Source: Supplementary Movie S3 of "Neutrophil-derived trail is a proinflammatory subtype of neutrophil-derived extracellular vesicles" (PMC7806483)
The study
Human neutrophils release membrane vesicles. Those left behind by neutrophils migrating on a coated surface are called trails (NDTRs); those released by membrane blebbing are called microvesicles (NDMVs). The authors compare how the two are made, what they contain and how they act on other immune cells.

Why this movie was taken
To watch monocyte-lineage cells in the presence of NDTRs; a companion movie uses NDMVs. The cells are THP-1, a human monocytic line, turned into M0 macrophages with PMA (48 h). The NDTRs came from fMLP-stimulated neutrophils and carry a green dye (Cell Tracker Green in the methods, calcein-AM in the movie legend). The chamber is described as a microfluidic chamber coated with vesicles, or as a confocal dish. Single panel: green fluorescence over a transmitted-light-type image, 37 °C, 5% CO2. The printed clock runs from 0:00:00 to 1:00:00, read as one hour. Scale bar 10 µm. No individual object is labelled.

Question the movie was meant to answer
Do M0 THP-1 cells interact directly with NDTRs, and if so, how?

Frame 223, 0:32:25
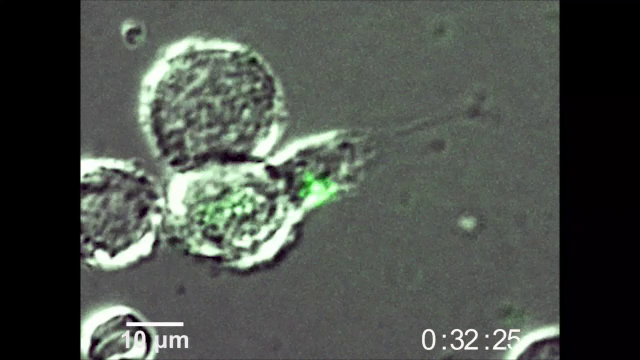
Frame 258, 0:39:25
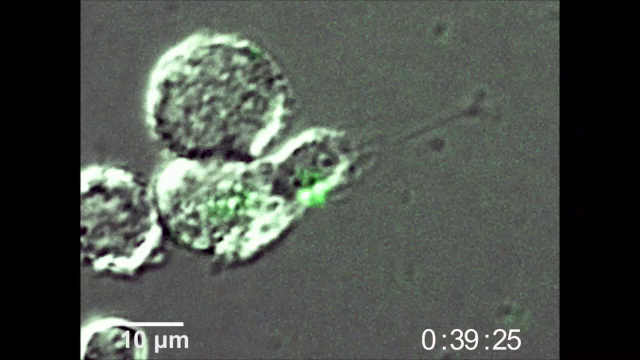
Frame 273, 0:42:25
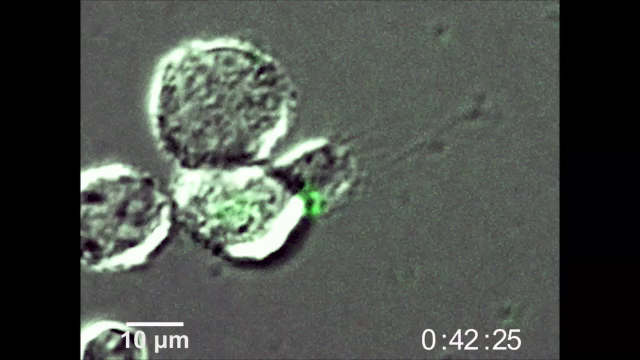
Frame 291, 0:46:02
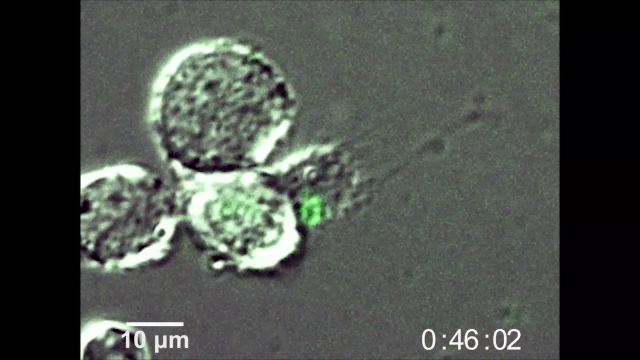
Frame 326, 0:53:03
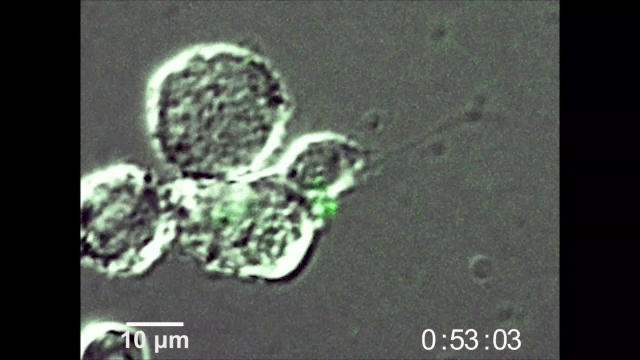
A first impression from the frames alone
The granular load parks at one place on the dish while the cell reshapes around it. Seen: having moved inward in steps until about 32 min, the dye cluster then stays, by eye, within roughly 2-3 µm of one dish position to the end, while the cell outline repeatedly widens, rounds and shifts by several micrometres. Established: phagosomes in macrophages can gather near the nucleus and microtubule-organizing centre. Inference: the load is held by a stable centre that cortical activity does not move. The alternative is material caught under the cell and stuck to the dish again, which would look the same in one plane and would undercut the uptake reading.

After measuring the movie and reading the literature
Swallowed neutrophil trail settles mid-cell and drifts slowly
In one macrophage, green neutrophil-trail material travels about 13 µm inward and then stays within about 2 µm of one place near the middle of the cell, drifting slowly with the cell; two other taken-up loads did not stay put, and nothing shows that the material is held by an anchor.

Against the finding first: parking is seen in 1 of 3 followed loads. The tail load of the same macrophage ranged over 6.6 µm late on, and the load in Movie S4 kept moving rearward, about 4 µm over frames 184-266. The tests that would show an anchor (nuclear and microtubule labels, height, nocodazole) cannot be run on these files.

In the one cell the observation is sound. Neutrophil-trail dye taken up at the lower edge moved about 13 µm inward between 16 and 32 minutes, slowing as it went. It then stayed within 1.7 µm of its mean position, or 2.3 µm on uncorrected green, for every threshold and window tried. The outline moved by 2.3 to 6.8 µm depending on direction.

It is not fixed. It drifted about 2.2 µm right and 1.6 µm down; dish debris moved only 0.3-0.4 and 0.6-0.7 µm. The cell body drifted the same way, and dye followed the body centroid at about 0.46 of its motion (r 0.71 and 0.92; 12 traced frames sharing a slow trend; detrended r 0.23 and 0.59). A deposit known to be on the dish scattered by 0.27 and 0.06 µm. So re-sticking to the dish is unlikely, though not excluded without z.

Does it move less than passive cytoplasm would? I tested this on review. A point held at a constant fraction between the edges would scatter by 1.19 and 1.11 µm, part of it tracing noise, against 0.80 and 0.61 for the dye, which stayed mid-cell throughout. Unlabelled texture stepped 0.50 µm per image at the dye and 0.63-0.74 elsewhere in the body. Both lean towards some decoupling from the edge, but they rest on one cell, hand traces and many failed texture matches. I cannot tell passive central residence from a tether. An outer-surface load carried by cortical flow also remains open.

The most likely reading is ordinary: inward transport to the cell centre, then residence there, in a cell that hardly travels between two neighbours and a tail with fibres on the dish. Fig 4A shows stills of this cell and calls it phagocytosis; neither the text, Fig 4 nor Fig S4 measures position afterward. Inward phagosome transport ending near the nucleus at similar speed is published (PMC5719076), as is microtubule-dependent central clustering of macrophage endolysosomes (PMC10354229). What is left as new is one soft vesicle load behaving this way once.

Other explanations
1. Active anchoring at a nucleus or MTOC: about 0.3 as a contributor to the above (overlaps with it). For: dye scatter below the passive null and below the centroid; lower texture motion at the dye. Against: it still follows the cell (r 0.71/0.92); 2 of 3 loads did not park; no marker; leukocyte MTOCs can be highly mobile (PMC4197085).
2. Stuck again to the dish under the cell: about 0.1. For: one focal plane, small scatter. Against: moved 13 µm first, then drifted about 1.9/1.0 µm beyond debris in the cell's direction. Not excluded without z.
3. On the upper outer surface, carried inward by cortical flow: about 0.15. Against: granular, overlies interior DIC granules; not decisive. No quench or membrane label.
4. Display or tracking artefact: under 0.05. Raw and corrected signal, three thresholds and both window types agree; the same tracker shows the earlier movement.

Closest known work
PMC5719076 (opened), nearest: macrophage phagosomes move centripetally; 2-3 µm ones often end at well-defined positions near the nucleus, and only 17% and 6% later leave by over 5 µm; effective velocity 0.7-2.3 µm/min. Same: inward at about 1 µm/min, then settling. Different: beads, nucleus as reference. Left as new: only that a soft vesicle load did this once, with dish and outline measurements.
PMC10354229 (opened): iRUFY3 and microtubules support pericentriolar clustering of endolysosomes in macrophages. Same: organelles gather centrally. Different: no EV cargo tracked in the passages read.
PMC4197085 (opened): MTOC highly mobile around the nucleus in leukocytes migrating in vivo; a caution against a fixed anchor.
PMC4752818 (abstract in search only): dynein clustering on phagosomes. PMC6296015 (abstract in search only): 3D distribution of EVs in endothelial cells.

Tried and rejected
Stage drift as the whole cause of late drift: debris moved too little in x. Patch phase correlation replaced by template matching; round-cell interior, left-cell and bottom-left templates were poor or hit the search limit. Automatic outlining of the touching S3 cells not attempted; 12 hand traces used. S4 automatic tracking before uptake and after about frame 270 follows DIC rims; the S4 late SD near 3 µm includes this and is not relied on. The constant-fraction null could not be checked with labelled interior points; texture matching failed in 15-27 of 55 steps.

